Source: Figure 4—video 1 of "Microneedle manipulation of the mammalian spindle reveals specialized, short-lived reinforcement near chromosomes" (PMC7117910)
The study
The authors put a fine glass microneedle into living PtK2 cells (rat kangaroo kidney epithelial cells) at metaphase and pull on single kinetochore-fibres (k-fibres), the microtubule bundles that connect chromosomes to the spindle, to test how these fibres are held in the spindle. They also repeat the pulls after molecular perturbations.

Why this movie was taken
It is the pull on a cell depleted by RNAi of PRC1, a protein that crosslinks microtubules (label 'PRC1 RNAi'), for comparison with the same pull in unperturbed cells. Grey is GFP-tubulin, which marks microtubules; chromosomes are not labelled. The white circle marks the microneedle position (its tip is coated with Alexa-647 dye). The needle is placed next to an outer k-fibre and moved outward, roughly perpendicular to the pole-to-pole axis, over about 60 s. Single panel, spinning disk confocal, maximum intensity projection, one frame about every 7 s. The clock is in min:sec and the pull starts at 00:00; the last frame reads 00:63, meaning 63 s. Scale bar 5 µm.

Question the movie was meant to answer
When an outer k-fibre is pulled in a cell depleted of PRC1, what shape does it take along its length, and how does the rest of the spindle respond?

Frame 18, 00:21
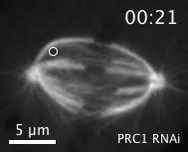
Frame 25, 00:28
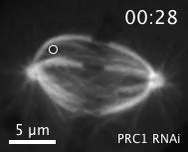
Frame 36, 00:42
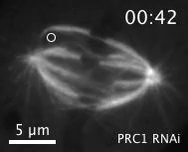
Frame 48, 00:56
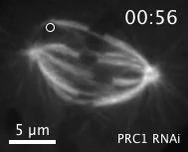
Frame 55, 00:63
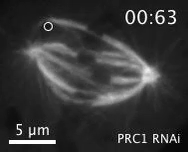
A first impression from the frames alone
The pole-side segment nearly vanishes in one step, and a maximum projection makes simple defocus less automatic. Seen: a clear pole-side segment at 00:35 is reduced to a very faint band at 00:42, while the kinetochore-side half stays bright. The near pole dims, but its other fibres remain well visible, and the segment does not recover when the pole partly brightens at 00:49. Background: the images are maximum-intensity projections, so a structure fades only if it leaves the imaged depth or loses microtubules. Inference: the needle may have tilted this segment out of the stack, or the fibre may have thinned, severed or partly detached on its pole side. Continued motion of the pole with the needle argues against complete detachment, but the pole could also be dragged by other links. Detachment would weaken any late shape reading.

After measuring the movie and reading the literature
Pulled spindle fibre fades near pole, cause open
When a needle pulls a chromosome-holding fibre in this one PRC1-depleted cell, the stretch between needle and pole fades sharply at 42 seconds; the likeliest cause is that this stretch tilts out of a very thin imaged slice, but thinning of the fibre cannot be ruled out without the original image planes.

What cannot be tested comes first. Telling a tilted fibre from a thinned or cut one needs the separate image planes, a pole marker or needle removal. The video is a projection and ends at 63 s, so the cause stays an inference from one event in one PRC1-depleted cell.

The fading is real. Between needle and pole, the fibre's peak falls from 65 at 35 s to 16 at 42 s and stays at 12 to 18, while the kinetochore-side half stays at 81 to 99. It had already halved during the first 35 s, when the fibre was pulled clear of its neighbours (inference). With ten unique images, the step is a single interval.

The first reader thought a maximum projection made defocus less likely. The Methods weaken this: these pulls used one slice or three slices 400 nm apart, because needle movement shifts the fibre in height. In the same image the left pole dims from 186 to 156 and left-side fibres by 7 to 11%, while the right side is unchanged. That fits a left end moving in depth. But the segment loses 75%, so tilting of the whole half is not enough; this stretch would have to dip steeply. A registration test of depth change was inconclusive.

Complete separation from the pole is less likely. A faint band remains, about 19 to 27% of the 28 s integrated signal, and the pole follows the needle as before: 16 px per 20 px of needle rise before fading, 17 per 20 after. Drag through other links could imitate this.

One of four other movies, an unperturbed cell, shows a similar sudden drop (ratio 1.40 to 0.36), so PRC1 loss is not required. There the dim segment stays continuous and the ratio rises to 0.64 to 0.67 after needle removal. Yet its pole barely dims at the drop, the segment stays narrow, and absolute recovery is partial (24 to 41, from about 90), partly favouring real thinning or loss of neighbours. Figure 3 video 2 lacks the selective loss; its general dimming reverses.

Figure 4D traces the fibre through the faint stretch and plots its curvature; the passages I read do not discuss the fading. The nearest paper opened, PMC9642996, requires the whole fibre to stay in one plane and cites breakage under larger, longer pulls.

I judge steep local tilt about 55% likely, partial loss of microtubules or peeling 33%, severing 10%. The practical point is small: the late pole-side shape in this example rests on faint signal, while the kinetochore-side half, which carries the paper's claim, stays bright.

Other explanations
A. Real loss of microtubules from the pole-side stretch without full separation: peeling from neighbours, splaying, thinning or fracture. About 33% as the main cause. For: the selectivity; the narrow, only partly recovering segment in the unperturbed cell; the slow decline before the step. Against: simultaneous dimming of the left pole and left fibres here. Peeling alone fits the slow decline better than the step. PMC9642996 mentions possible local fracturing and breakage under larger, longer pulls.
B. Complete severing or detachment from the pole. About 10%. For: very low residual, no recovery by 63 s. Against: residual band, unchanged needle-to-pole coupling, the kinetochore-side arc still bent round the needle. The pole could be dragged through other links, so not excluded.
C. Bleaching, exposure, display scaling or the drawn circle. Under 2%: right side and kinetochore-side segment are steady.

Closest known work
Nearest opened: PMC9642996 (Suresh et al. 2022, passages read): same lab and assay; includes k-fibres only if their entire length stayed in the same z-plane, mentions possible local fracturing at high curvature, and says larger, longer manipulations end in complete breakage, citing Long et al. 2020. Different: no selective pole-side dimming in the passages read.
PMC7117910 (source, opened): same movie, height change named as a limitation, fading not discussed in passages read.
PMC5706958 (opened passages): laser-cut PtK2 k-fibres gather NuMA and dynactin at new ends, which move poleward; that would test severing, but no such label is present here.
Long et al. 2020 was not found and not opened.
Left as new: only the measurement that the pole-side half in this published example falls to a ratio of about 0.16 while still being traced. No new biology is shown.

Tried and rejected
Arc tracing from rough waypoints: contaminated by the ring after 42 s; replaced by cross-sections. First left-pole tracker jumped at 63 s; repeated with a local search. Registration as proof of a depth change: inconclusive. Neighbour-fibre test of whole-half tilt: small left-only dimming, too small to explain the segment alone. Automatic needle detection in Figure 1 video 1 failed in several frames and was not used. Bleaching and exposure rejected. Searches for Long et al. 2020 and the Kif15 k-fibre study did not return them.

